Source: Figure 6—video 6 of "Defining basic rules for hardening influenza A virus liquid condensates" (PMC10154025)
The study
The authors change temperature, the concentration of inclusion components, or the interactions between viral ribonucleoproteins (vRNPs), and test how this affects the material properties of the viral inclusions that influenza A virus forms in the cytosol of infected cells.

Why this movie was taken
It belongs to a fluorescence-loss-after-photoactivation experiment. A549 human lung cells were infected with PR8 virus, co-transfected with cherry-NP and photoactivatable GFP-NP, and treated with nucleozin, a drug that binds the viral nucleoprotein (NP); a separate set got DMSO. NP stands in for vRNPs. Only the cherry-NP channel (red) is shown; it marks inclusions throughout the cell and is the reference for the photoactivated GFP, shown in another video. The circle is presumably the region activated with 405 nm light. Live imaging was after 12 h of infection, 1 frame per second; the printed clock runs from 00:00:00 to 00:02:06 (read as h:min:s). The printed scale bar says 50 µm, which looks too large for one cell and may be wrong.

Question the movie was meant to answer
How do the cherry-NP inclusions behave over about two minutes in a nucleozin-treated cell, inside and outside the circle?

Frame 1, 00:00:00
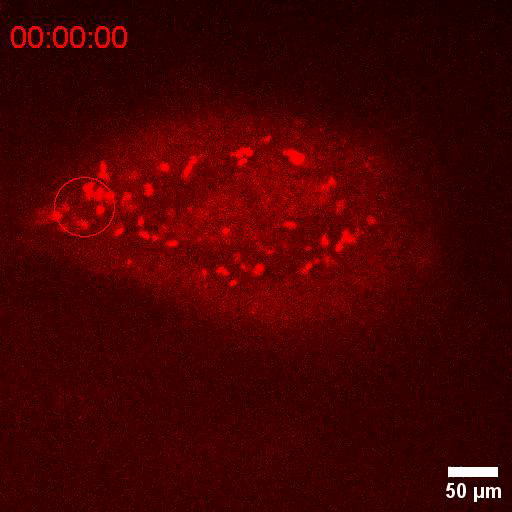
This A549 cell is sorting newly made influenza genomes in its cytosol. Each of the eight genome segments is an RNA coated with NP and carrying a viral polymerase, together a vRNP. From other work, vRNPs leave the nucleus, bind Rab11a on recycling-endosome membranes and gather near ER exit sites into liquid-like inclusions, where segments are thought to meet before being packaged. In untreated cells these inclusions are usually roundish, and they fuse, divide and exchange material. Nucleozin bridges NP molecules, and the study tests whether such stronger vRNP–vRNP binding hardens them. The paired GFP-NP channel would report how quickly activated NP leaves the circle; cherry-NP shows where the inclusions sit and whether they move.

At the start, cherry-NP is concentrated in dozens of separate inclusions, many ringing a diffusely labelled central area that is probably the nucleus. Several are elongated or lobed, or look like clumps of touching bodies that have not rounded up, which fits stiffened material, although one still image cannot exclude neighbours blurred together or membranes shaping them. Fainter signal between them suggests some NP remains dispersed. The circle covers a cluster in the cell's tapered end, leaving most inclusions outside for comparison.

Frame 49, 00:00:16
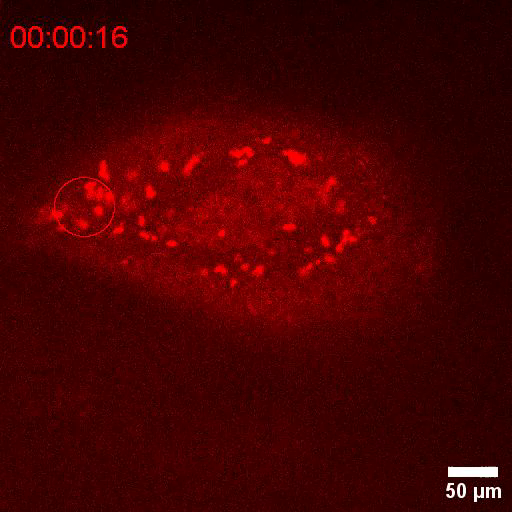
Over these 16 seconds the inclusions mostly hold their places and keep their shapes, as expected if nucleozin has locked vRNPs into stiff aggregates. The rod-like body beside the presumed nucleus tilts slightly but stays elongated, and the lobed clump further along the nuclear edge keeps its separate lobes. A liquid body this small would usually round up within seconds unless something held it out of shape. Attached membranes could do that, so the persistence supports hardening without proving it.

The inclusions are not frozen. A small one overlying the central area and another near the cell margin each drift by about their own width or less, while their neighbours barely move, so the whole cell is not simply shifting. Local cytoplasmic jostling or short tugs by motors on Rab11a membranes could cause this. The cluster inside the circle also stays together, with only slight shifts, and no clear fusion or splitting occurs anywhere. Stable position does not reveal whether NP molecules are exchanging; that needs the GFP-NP channel.

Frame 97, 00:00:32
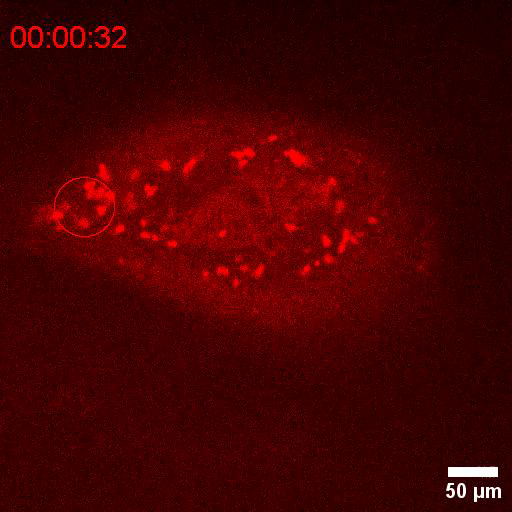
The inclusions keep behaving as discrete bodies that jostle without flowing together. The rod beside the presumed nucleus and the large lobed clumps along its edge are still not round after 32 seconds, which strengthens the earlier reading that nucleozin's NP cross-links, perhaps with help from attached membranes, resist surface tension.

The shape changes are mixed. One inclusion between the circle and the nucleus goes from compact to notched and two-lobed, and a liquid droplet would tend to do the reverse. It may be a pair of stuck aggregates turning or pulling slightly apart. Toward the cell's broad end, the irregular clump was already branched at the start. Its lower lobe now joins the rest through a fuller neck, but the clump does not round up, so closer contact or focus is more likely than true fusion. A slender neighbour of this clump does shorten, by roughly a quarter at about 26–30 s, without losing much total cherry-NP signal. Partial relaxation could do this, as could tilting.

A small inclusion at the upper nuclear edge creeps most of its own width along the margin, away from the lobed clump, so weak local transport or jostling persists. Inside the circle, the cluster keeps its arrangement, with shifts no larger than those outside.

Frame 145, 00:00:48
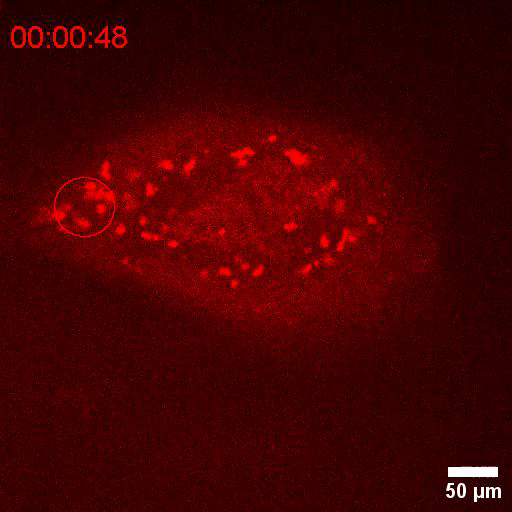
The inclusions still hold their neighbourhoods without merging, but their outlines are less fixed than the rod suggested. The rod near the presumed nucleus stays long until about 37 s, is clearly shorter by 40 s, and remains short but irregular. Partial relaxation by surface tension could do this, but it does not become round, so a stiff body tipping out of the focal plane, or a membrane-linked chain bending, is at least as likely. This weakens my earlier use of the rod as evidence for hardening. The notched inclusion nearer the circle keeps its two lobes for most of the interval, then looks more compact, which fits turning as well as coalescence.

The lobed clump along the nuclear edge and the branched clump in the broad end are better evidence for stiffness, since both stay non-round after 48 seconds. Inside the circle, the cluster keeps its arrangement with only slight shifts, so cherry-NP shows no obvious whole-inclusion departure from the reference region.

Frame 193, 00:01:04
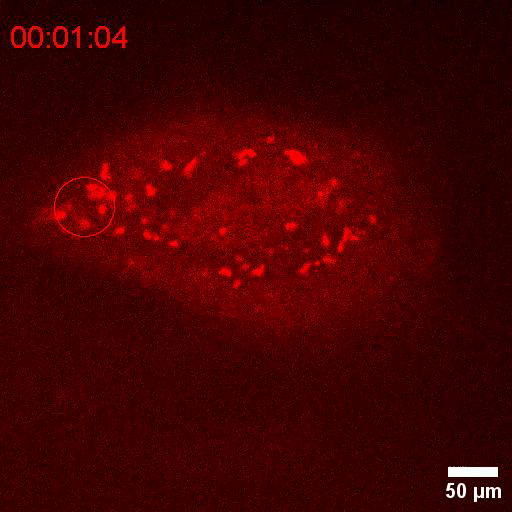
The inclusions change outline by turning and bending, with little sign of flow. The rod beside the presumed nucleus, short at 48 s, is long again within about 2–5 s and is still elongated at 64 s. Surface tension does not stretch a droplet back into a rod, so its earlier shortening was probably tilting or bending, not liquid relaxation. That restores some of its weight as evidence for stiffness, although a motor pull or attached membranes could also lengthen a soft body.

The lobed clump on the nuclear edge closes into a more arched shape at about 59–65 s as its side lobe draws in or leaves focus, but it keeps its other lobes, as if linked pieces had swung about their contacts. The branched clump in the broad end also stays non-round. A few small inclusions near the lower nuclear edge fade while neighbours stay bright, probably by leaving focus.

Inside the circle, the upper bodies stay side by side and no closer to merging than before. The circled cluster keeps its arrangement but has begun to creep toward the nucleus, by about a quarter of an inclusion width since the start, while bodies in the broad end have hardly moved.

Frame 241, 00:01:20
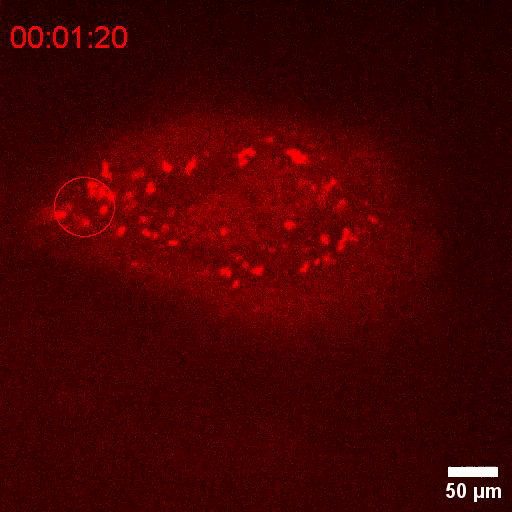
The inclusions continue to pivot and jostle locally without pooling. The rod beside the presumed nucleus keeps its length until about 74 s, then shortens again by 80 s into a stubby, slightly notched body. Having shortened, lengthened and shortened once more, it is more likely a stiff or linked aggregate tipping or bending than a droplet relaxing, though attached membranes or motors could also deform it.

The arched clump on the nuclear edge keeps its lobes, and the branched clump in the broad end stays irregular. That clump's slender neighbour, shortened since about 30 s, shows no clear further change in length, so it has neither stretched back like the rod nor become round. A faint inclusion between the circle and the rod brightens, probably by rising into focus rather than by gathering new vRNPs so quickly.

Inside the circle, the upper bodies remain side by side and separately recognisable. The whole cluster keeps creeping toward the nucleus, now about a third of an inclusion width from its starting place. Inclusions just outside the circle shift the same way by a similar or slightly smaller amount, and those in the broad end do not, so the tapered end is probably moving as a unit, without exchange of whole inclusions.

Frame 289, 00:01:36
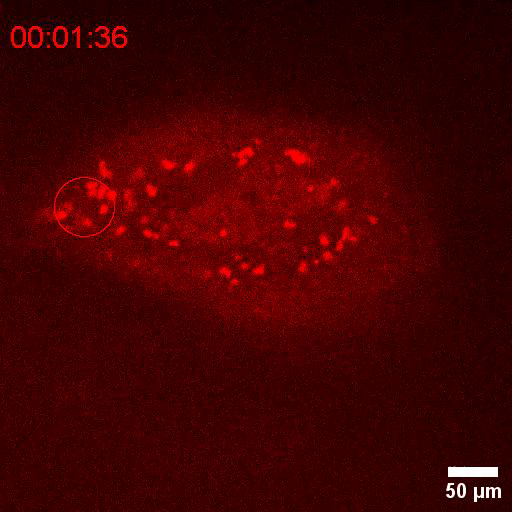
The inclusions keep regrouping by contact and separation, without pooling. The branched clump in the broad end loosens, most clearly around 84 s, when its lower lobe stands nearly apart, and the neck stays thin at 96 s, which supports the earlier view that it is made of touching pieces. The upper bodies inside the circle still lie side by side as distinct bodies.

A small inclusion on the upper nuclear edge holds nearly still until about 82 s, then creeps roughly its own width toward the arched clump by 93 s and comes close without visibly joining it. It had earlier crept the other way, away from that clump, so short tugs on Rab11a membranes explain it better than steady drift of the surrounding cytoplasm. The arched clump opens into a slightly more branched outline but keeps its lobes.

The former rod goes further, becoming nearly round by about 87 s and staying stubby to 96 s, with less total cherry-NP signal than when it was long. Loss of part of it from focus by tipping would explain that, but relaxation cannot be ruled out.

The circled cluster keeps its arrangement but now lies almost half an inclusion width nearer the nucleus than at the start, so it is not a fixed reference for the GFP-NP measurement.

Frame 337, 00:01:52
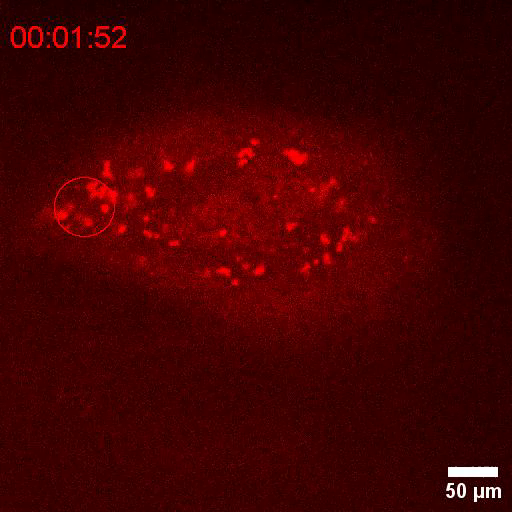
The inclusions keep turning and bending as linked pieces, and nearly two minutes in they have not pooled. The former rod, nearly round a little earlier, lengthens again along its old axis from about 100 s and is clearly elongated by 105–112 s, though shorter than at the start. A relaxed droplet would not stretch back unaided, so tipping of a stiff body is again likelier, with a membrane pull as the alternative. The clump on the upper nuclear edge, slightly branched at 96 s, curls back into an open arch by about 106 s and keeps its lobes. The small inclusion that had crept toward it stays beside it as a distinct body, so proximity has still not led to visible fusion; nucleozin cross-linking could explain that, as could separate membrane tethers.

On the lower nuclear edge, one inclusion becomes flatter from about 105 s and slightly longer by 112 s. Rounding would not do this, so it probably turned or was pulled on by attached membranes.

Inside the circle, two of the upper bodies draw closer together than before, by contact or overlap. The cluster continues its creep toward the nucleus, most bodies now roughly half an inclusion width or more from where they began, and a body that straddled the circle's outer border now lies mostly inside it. Just outside, an elongated inclusion swings more upright between about 96 and 99 s.

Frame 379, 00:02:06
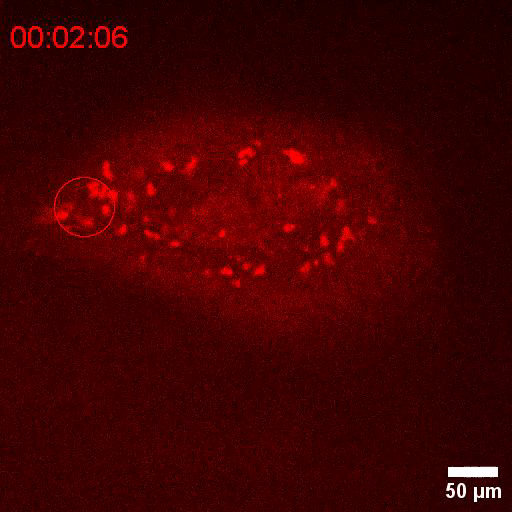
The inclusions end the two minutes much as they began, as separate, irregular bodies that shift against one another without pooling. Two small inclusions on the lower nuclear edge toward the tapered end, distinct at 112 s, look joined into one elongated body at 120 s, like two beads at 123 s and joined again at 126 s. They have alternated like this since the start of the movie, so they are probably touching end to end and not fusing. The flattened inclusion further along that edge shortens again, as expected of something turning. The rod stays elongated. The arched clump keeps its lobes, and its small neighbour dims for a time without visibly joining it, probably by losing focus.

The circled cluster keeps its arrangement but finishes about half to three-quarters of an inclusion width nearer the nucleus than at 0 s. Its bodies on the outer side have moved inward, while the upper body nearest the nucleus lies across the circle's border, so movement of whole inclusions could take a little activated GFP-NP out of the measured area. Together, the persistent lobes and reversible outlines fit vRNPs stiffened by nucleozin, but membrane tethering could contribute. Attributing the behaviour to the drug requires the DMSO cells, and molecular exchange requires the GFP-NP channel.

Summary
In this infected, nucleozin-treated A549 cell, cherry-NP marks cytosolic vRNP inclusions, which earlier work places with Rab11a membranes near ER exit sites, where genome segments are thought to meet [PMC6456594]. Nucleozin bridges NP molecules [PMC4939526], which should stiffen them. From 0 to 126 s most inclusions stay in their neighbourhoods, many around the presumed nucleus, and irregular clumps persist without clear fusion or splitting.

Several outlines change reversibly. The rod near the nucleus shortens by about 40 s, is long again by 51–75 s, is nearly round at about 87 s and is elongated again from about 105 s, though shorter than at first. Two touching inclusions on the lower nuclear edge alternate between beads and a short rod throughout. Other changes last: the upper lobed clump closes into an arch at about 59–65 s and reopens only slightly, and a slender inclusion in the broad end shortens at about 26–30 s and stays short. Stiff, linked aggregates turning or bending explain most of this, although membrane tethers, motors, focus and some relaxation could contribute.

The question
The movie answers this partly. Inside and outside the circle, inclusions jostle and turn but stay separate and irregular. The circled cluster keeps its arrangement but creeps toward the nucleus, slowly at first and mostly after about 48 s, ending about half to three-quarters of an inclusion width from its start. A body on the circle's outer border moves inside, and the upper body nearest the nucleus comes to lie across the border, so drift could slightly alter the measured GFP-NP.

The companion movies help. In the GFP-NP movie of this cell, the circle lights up at about 6 s and bright, compact bodies remain there, matching the cherry-NP bodies, to 126 s; the display is saturated, so the amount retained cannot be read. In the DMSO cell the activated signal in the circle falls to less than a quarter of its peak, partly perhaps by bleaching, and the inclusions are many, small and rearrange more. This fits hardening, but it is one cell per condition, with different inclusion sizes.

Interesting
1. Drift toward the nucleus is graded: largest in and beside the circle, smaller along the lower nuclear edge and near zero in the broad end, so it is not the stage moving. The tapered end may be retracting, or cytoplasm may be flowing; the blurred cell edge does not settle which. Drift: confident; cause: unsure. Image the cell edge with a membrane marker, and inhibit myosin II.

2. The large lobed body on the nuclear edge toward the broad end scarcely moves or changes shape, while a small neighbour creeps along that edge away from the arched clump at about 17–36 s, then toward it at about 82–93 s. The reversal suggests tugs by motors more than flow; size, or anchoring to ER, could limit the larger body. Low to moderate confidence, from few bodies. Track inclusions by size in 3D with ER and Rab11a markers, with and without nocodazole.

3. Clumps and pairs open and close yet keep their lobes, suggesting flexible links between stiff pieces. Moderately sure of the shape changes, unsure of the links. Fast volumetric imaging would test for tilting; correlative electron microscopy could show whether membrane or vRNP bridges join the lobes.

